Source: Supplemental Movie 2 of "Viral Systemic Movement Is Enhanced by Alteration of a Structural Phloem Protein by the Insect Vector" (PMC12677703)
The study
The authors examine how a salivary protein of the aphid Myzus persicae, the tobacco phloem protein SEO (sieve element occlusion) and cucumber mosaic virus relate to each other in Nicotiana tabacum. Part of the work tests in vitro how purified SEO protein behaves in solution.

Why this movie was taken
It belongs to the in vitro phase separation assays. No cells are filmed: the sample is recombinant tobacco SEO fused to GFP (green), made in Drosophila S2 cells and purified. The green bodies are GFP-SEO droplets (condensates). In a FRAP (fluorescence recovery after photobleaching) test, individual droplets were bleached with a high-power 488 nm laser pulse on a Zeiss LSM710 confocal, 60x oil objective, and fluorescence in the bleached area was followed. Single panel; a white arrowhead in the frames appears to mark the bleached droplet. Scale bar 5 µm. No clock is printed; the frame interval and the exact moment of bleaching are not given. The movie was matched to this assay from the text and the frames, as its caption gives only its number.

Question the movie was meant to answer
What happens over time to the fluorescence of a GFP-SEO droplet that is photobleached, compared with the other droplets in the field?

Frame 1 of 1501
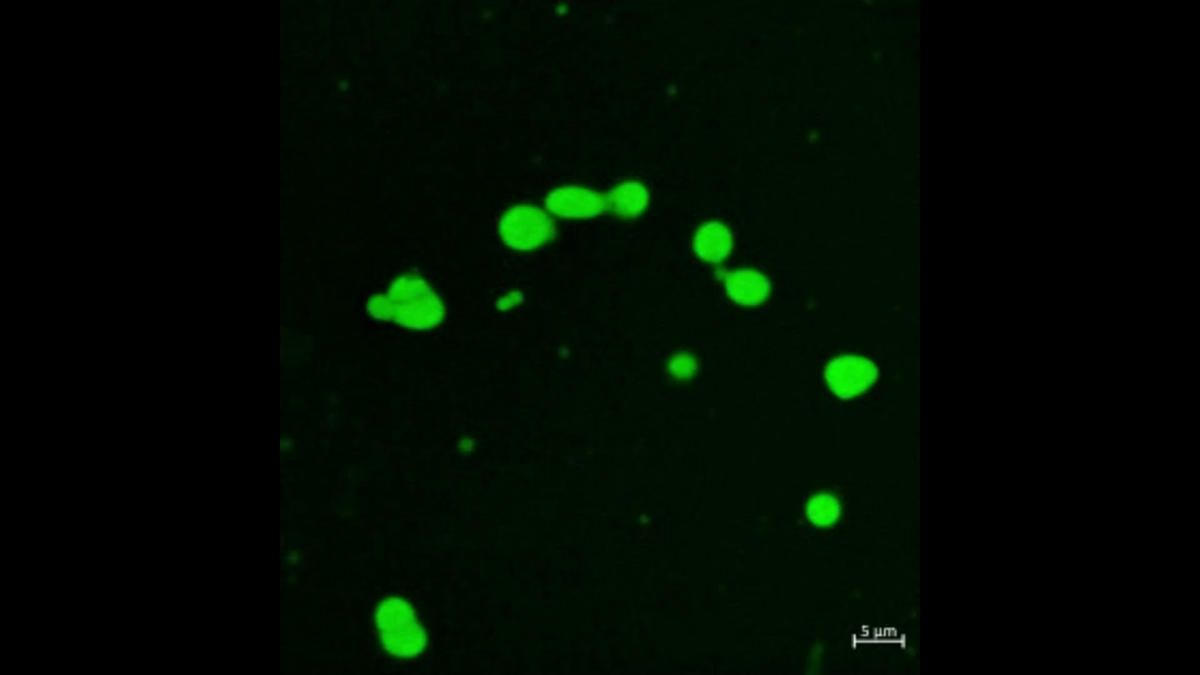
Purified tobacco SEO protein fused to GFP has separated from solution into dense bodies, with no cell or membrane to shape them. The GFP signal is concentrated in bodies about 3-5 µm across and in some smaller specks, while the surrounding solution is nearly dark, so little fusion protein appears to remain dilute. In plants, SEO proteins assemble into the phloem P-protein filaments and bodies of sieve elements, which are thought to help plug injured sieve tubes; this sample asks only how the protein behaves by itself.

Several isolated bodies are round, as surface tension would make a liquid. Others touch as pairs or clusters, some with a seam or narrow neck still visible, and one single body is blunt and angular. These could be droplets caught while fusing, or a viscous, partly gelled material that relaxes slowly; one frame cannot decide.

FRAP will test this mobility. The laser destroys GFP fluorescence without removing the protein, so signal can return mainly if unbleached SEO-GFP moves in, from the rest of the droplet or, if the whole droplet is bleached, from the surrounding solution. No droplet looks bleached yet: the large ones are similarly bright, making this a pre-bleach reference, and the dimmer small ones may simply lie partly out of focus.

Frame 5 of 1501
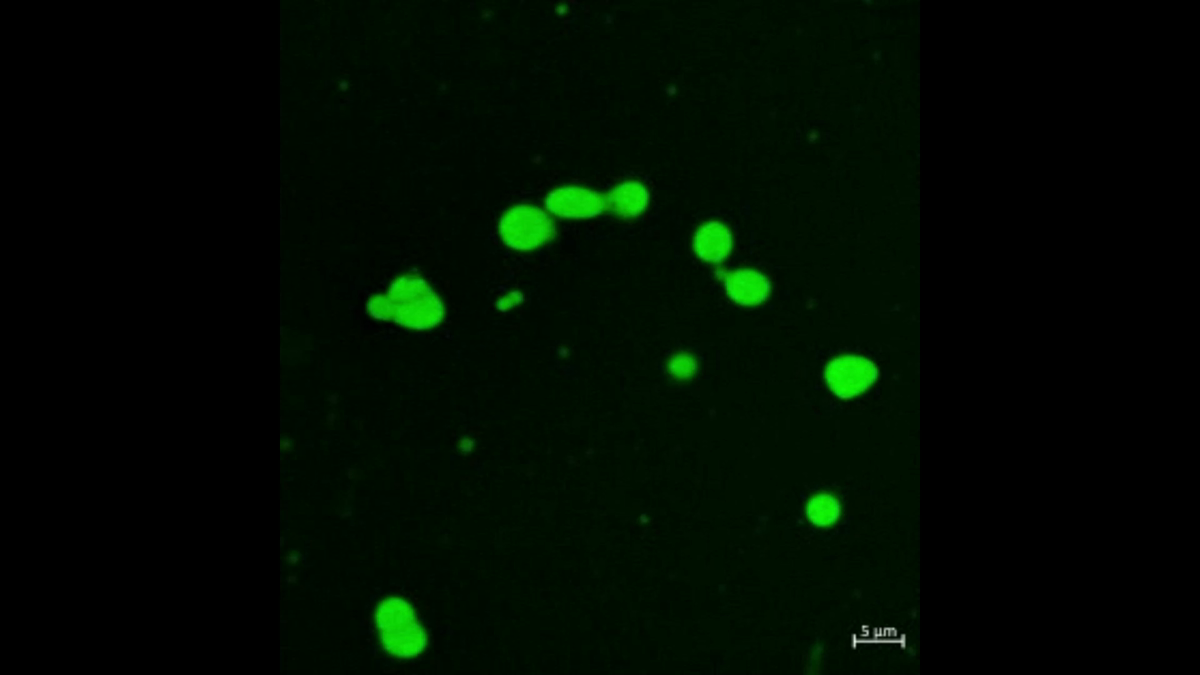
The SEO-GFP bodies did not visibly change over these few frames. No droplet has lost its GFP signal, so the protein is still in its pre-bleach state. The isolated round droplet looks equally bright right across its width, which gives a steady baseline: ordinary imaging light is not measurably fading the GFP over this short stretch, so a later sudden drop in one droplet could be credited to the bleach pulse.

The touching bodies also hold their shapes. The neck between the elongated body and its round neighbour has not widened, and the seams in the clusters remain. A very fluid protein phase would pull such necks together quickly, but with the frame interval unknown and only four frames elapsed, this stillness cannot yet separate slow fusion from a gelled, arrested contact. The bodies also stay in place, probably because they have settled on the glass.

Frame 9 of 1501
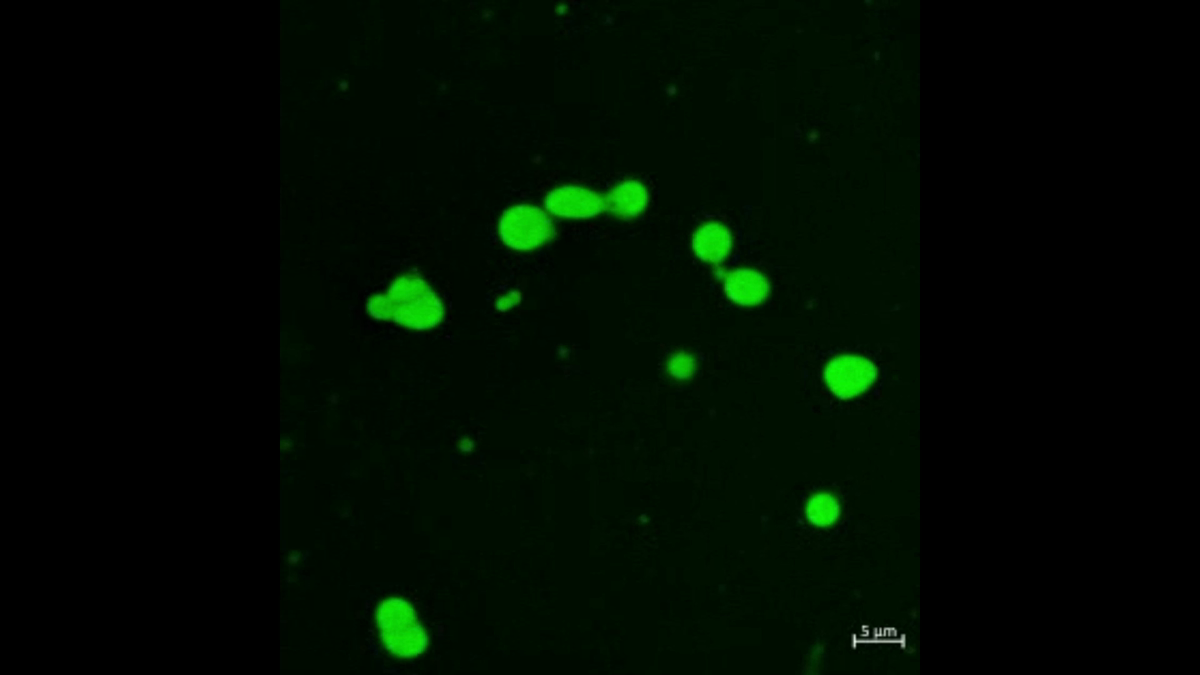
The SEO-GFP bodies again show no visible change, so the protein is still in its pre-bleach state: every large body keeps its GFP signal, including the isolated round droplet, and none has a darkened spot or a dimmed interior. The droplets neither grow nor shrink, and the small specks persist beside them. Any exchange of protein between droplets and solution is therefore balanced or too slow to see, and uniform labelling would hide it in any case. Only bleaching one droplet can reveal it.

The thin bridge between the two neighbouring round bodies and the neck of the elongated pair also persist without thickening. This adds slightly to the case for slow-relaxing, viscous or partly gelled contacts, but the unknown and probably short elapsed time still leaves slow liquid fusion possible.

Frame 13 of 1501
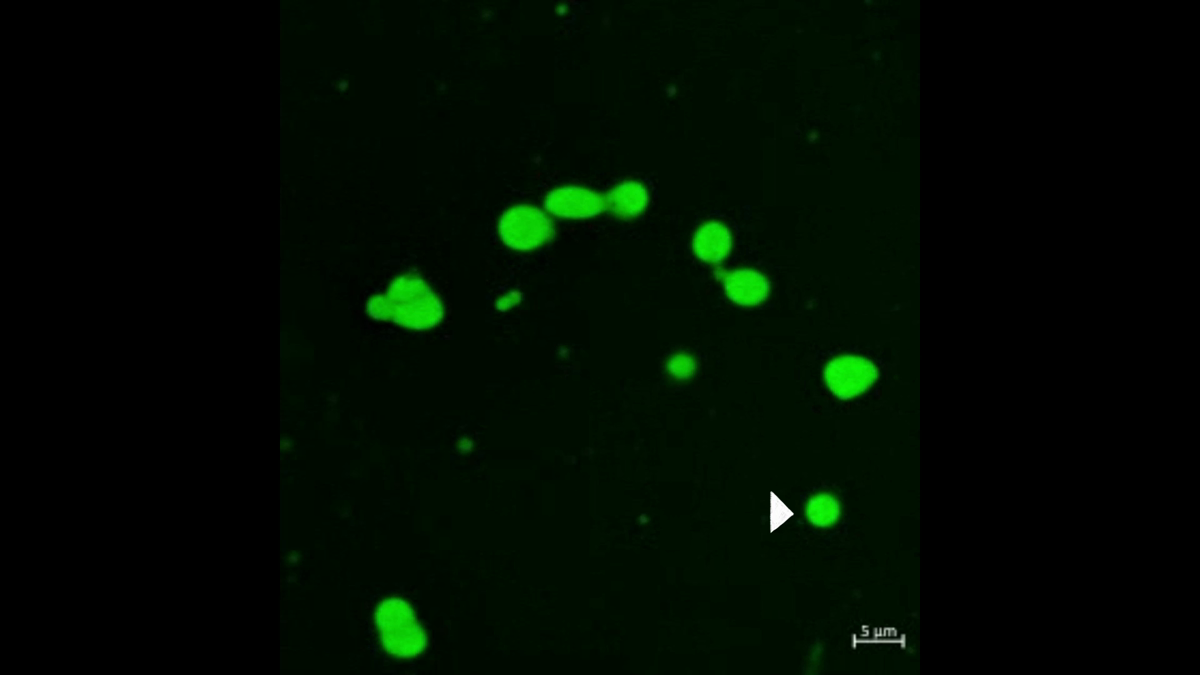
The SEO-GFP protein is still unbleached and the droplets are visibly unchanged, but the authors' arrowhead now singles out the isolated round droplet, about 3.5 µm across, as the probable target. Its GFP signal is as strong and even as before, so the marker comes before any visible loss.

This droplet makes a clean test because it touches no neighbour: fresh SEO-GFP cannot flow in through a neck. If the pulse bleaches only part of it, recovery would mainly report protein mixing inside the droplet. If it bleaches the whole droplet, fluorescent protein would have to arrive from the surrounding solution, which is nearly dark and probably a poor supply, so weak recovery would not by itself prove that the interior is solid. The round outline suggests that surface tension shaped the droplet, but it could have gelled since. The unmarked bodies nearby keep their signal and will serve as controls for imaging fade or focus drift.

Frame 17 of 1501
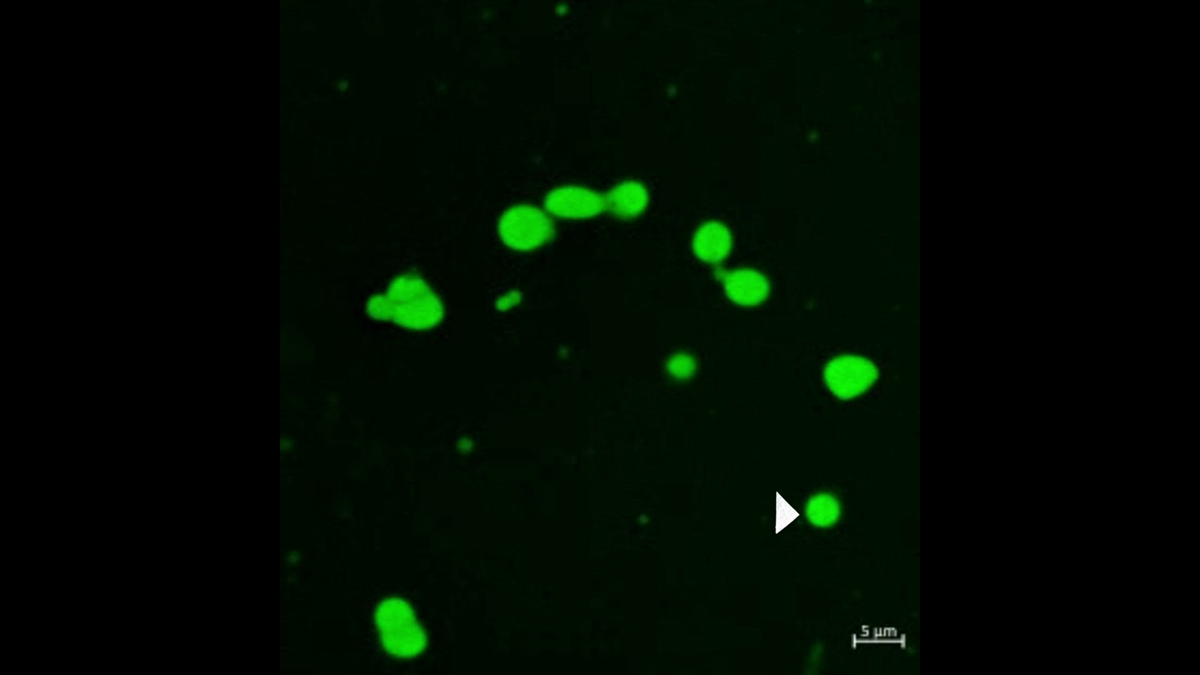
The SEO-GFP droplets did not visibly change over this interval. The isolated round droplet keeps its full, even GFP signal and its outline, so its protein is still unbleached; only the authors' arrowhead has shifted toward it, which is annotation and not a response of the sample. This strengthens the reading that this droplet is the FRAP target.

The unmarked bodies are equally steady: the blunt, angular one nearby has not rounded up, and the necks and seams between touching bodies persist. The protein in them is therefore either too viscous or gelled to relax over these few frames, or the frames span too little time to tell. The dimmer small droplet also keeps its brightness, which argues against focus drift so far and leaves the field a stable reference for the bleach.

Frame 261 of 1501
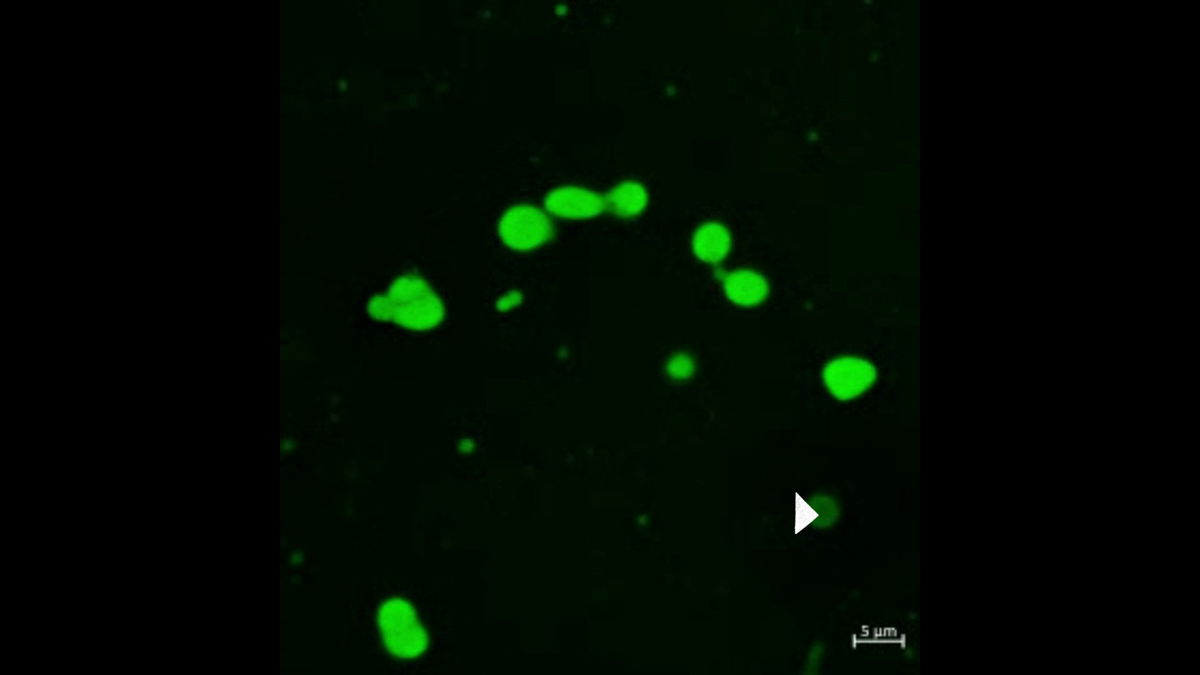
The laser has destroyed almost all GFP fluorescence in the isolated round droplet, and the SEO-GFP there has already begun to recover. The droplet fell to about 3% of its signal in one step near frame 30 and climbed to about 34% by frame 261, so the present glow is mostly recovery and not incomplete bleaching. It keeps its diameter, about 3.2-3.4 µm, so the protein probably stayed and only fluorophores were lost. The angular body and other large bodies kept about 97% of their signal.

The droplet refilled from its surface. Soon after the pulse it was evenly dark, then a ring formed: around frames 100-150 the centre was about 20% dimmer than the outer zone, and by frame 261 about 10% dimmer. Because the ring appeared after an even bleach, uneven bleaching explains it poorly; unbleached SEO-GFP entering at the surface and mixing slowly inward fits better. In models, inward filling marks slow mixing in the dense phase, while surface-limited exchange recovers evenly [PMC11424094].

The pulse also darkened the faint signal in the solution out to about 7-8 µm, and this zone has only partly refilled. The local supply of fluorescent protein was therefore reduced too. Seams and necks elsewhere persist.

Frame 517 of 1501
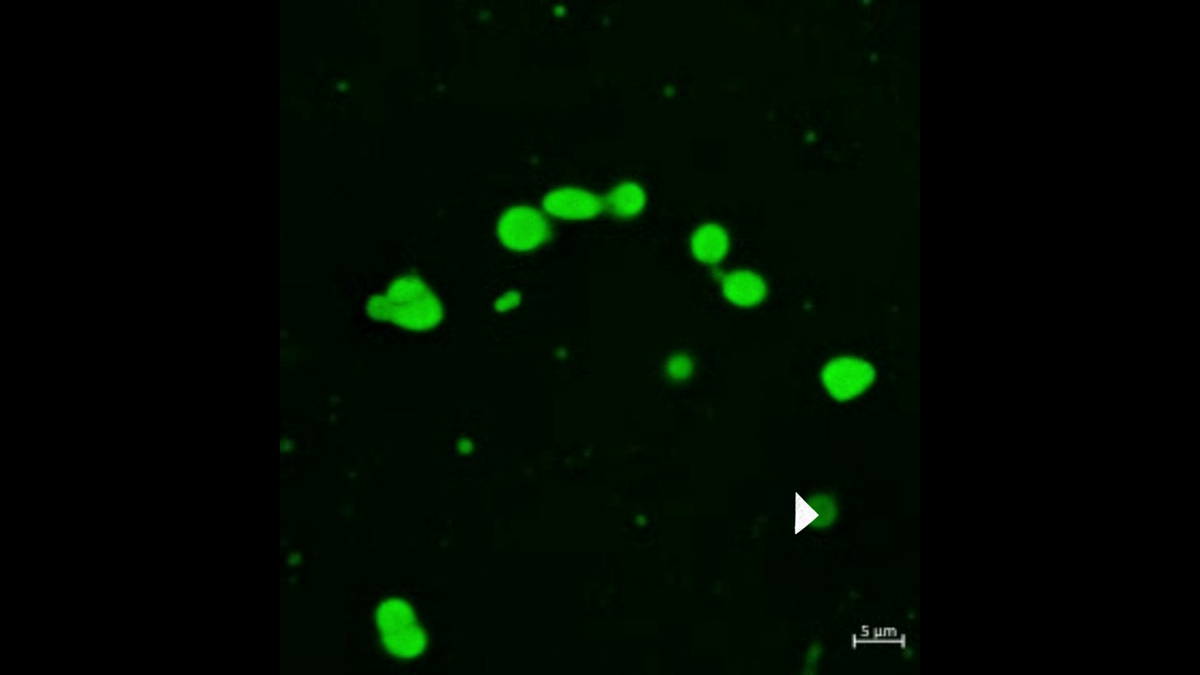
The bleached droplet is still regaining fluorescence, so unbleached SEO-GFP is probably still moving in, though more slowly than before. Its signal has risen from about 34% to 45% of the starting level, while the large unmarked bodies faded by only about 2%, so the gain is not a change in laser power.

The droplet has kept its size, which fits exchange of bleached for fluorescent protein rather than net growth. Its centre is now only slightly dimmer than its rim, so the ring has nearly filled in, as expected if entering protein mixes inward. Less-bleached protein above or below the focal plane could contribute as well. In other work GFP can return from a reversible dark state within seconds [PMC4169462]; that should brighten the droplet evenly, so it does not explain the filling from the rim. The faint surrounding solution has stayed darker near the target than farther away.

Seams and necks elsewhere have not fused. The small dim droplet lost about a tenth of its signal, far more than the large bodies, while faint specks brightened in place. This points to a slow focus change, so fading of the thin bridges over this interval cannot be read as their thinning.

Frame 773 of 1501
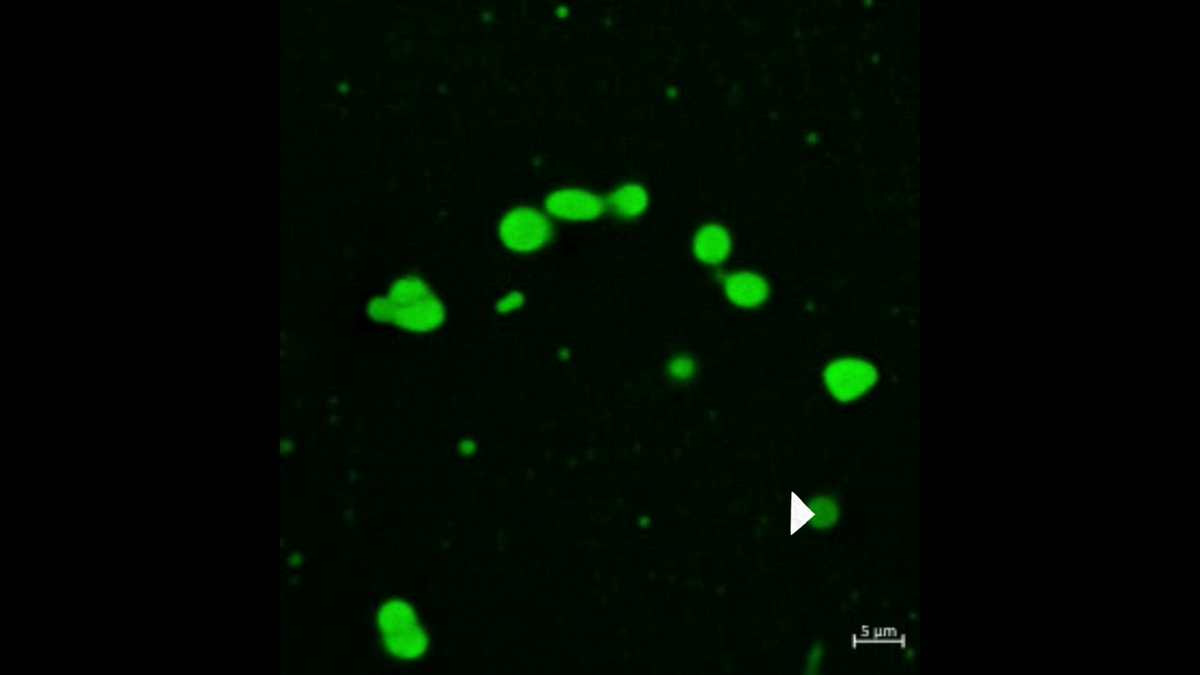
The bleached droplet is recovering more slowly but has not stopped. Its SEO-GFP signal rose from about 45% to 50% of the starting level, roughly half the gain of the previous interval, while the large unmarked bodies faded by only another 1-2%.

The droplet now glows evenly: the last trace of the dim centre has gone and the profile matches an unbleached droplet. SEO-GFP that entered at the surface has therefore probably spread through the interior, so at least part of the protein is mobile, though from here further internal mixing will be invisible.

The slowdown may mean that a share of the protein is bound in a gel-like network and does not exchange. It could equally mean that the dilute solution, itself darkened near the target by the pulse, supplies little fluorescent protein, or that imaging fade offsets slow entry. The droplet nearly keeps its size. Touching bodies remain unfused, but the bridge and neck signals, like the small dim droplet, keep dimming while specks brighten, so focus is probably still drifting and these contacts are weak evidence of how the material relaxes.

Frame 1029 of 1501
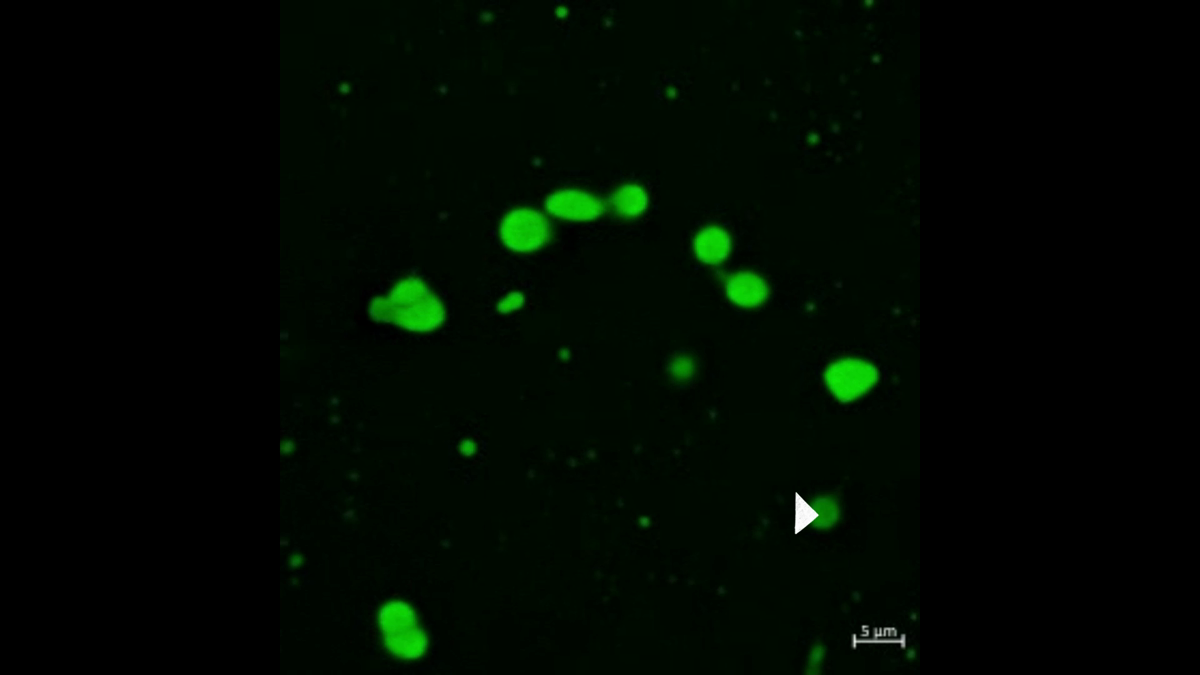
The bleached SEO-GFP droplet has levelled off at about half its starting signal. The large unmarked bodies lost 3-4% over the same interval, so relative to them the target still gained slightly, from about 53% to 55%. A little fluorescent protein is probably still entering, roughly offset by imaging fade or focus loss.

An early gain followed by a near-plateau suggests that some SEO-GFP exchanges while some may stay put, perhaps in a cross-linked or gel-like network. Scarce fluorescent protein in the surrounding solution could also cap the recovery, since the whole droplet and the solution around it were bleached. The interior stays even, so the plateau cannot be divided between these causes.

Focus is clearly drifting. The small dim droplet lost about a sixth of its signal and blurred, the small lobe of one cluster dimmed, and specks that were already present brightened in place. The imaging plane has probably moved toward the surface where the specks sit. The faint wisp at the target's edge, which does not reach another body, may belong to these specks and is no clear supply route.

Nothing has fused and the angular body has not rounded, which still favours slow relaxation, but the fading necks and bridge are weak evidence because they are leaving focus.

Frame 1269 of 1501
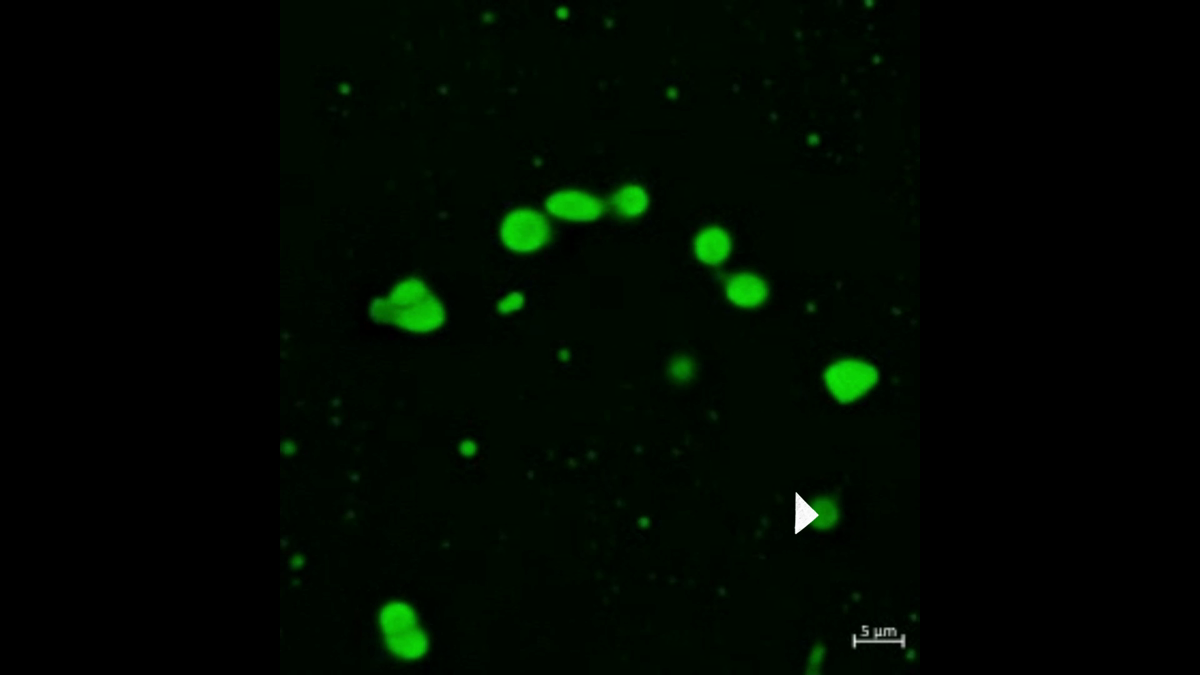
The bleached SEO-GFP droplet stays only partly recovered, at about 51% of its starting signal, a change since the last look that is close to flicker. The large unmarked bodies faded by another 2-3%, so relative to them the target sits near 57%. Any entry of fluorescent SEO-GFP is now very slow, or nearly balanced by imaging fade and focus loss.

A whole-droplet bleach mixes the effects of bound protein, slow crossing of the droplet surface and scarce fluorescent supply. The recovery supports some mobility, but the incomplete return does not measure an immobile fraction.

The bleached droplet keeps its size and an even interior, so the protein shows no net loss or growth. The angular body nearby has not rounded and the touching bodies have not fused, consistent with a very viscous or partly gelled material. The thin bridge between the neighbouring round pair now has only about half its original signal. Because the small dim droplet also fades while specks go on brightening, the bridge is more likely slipping out of focus than breaking, but this movie cannot exclude slow breakage.

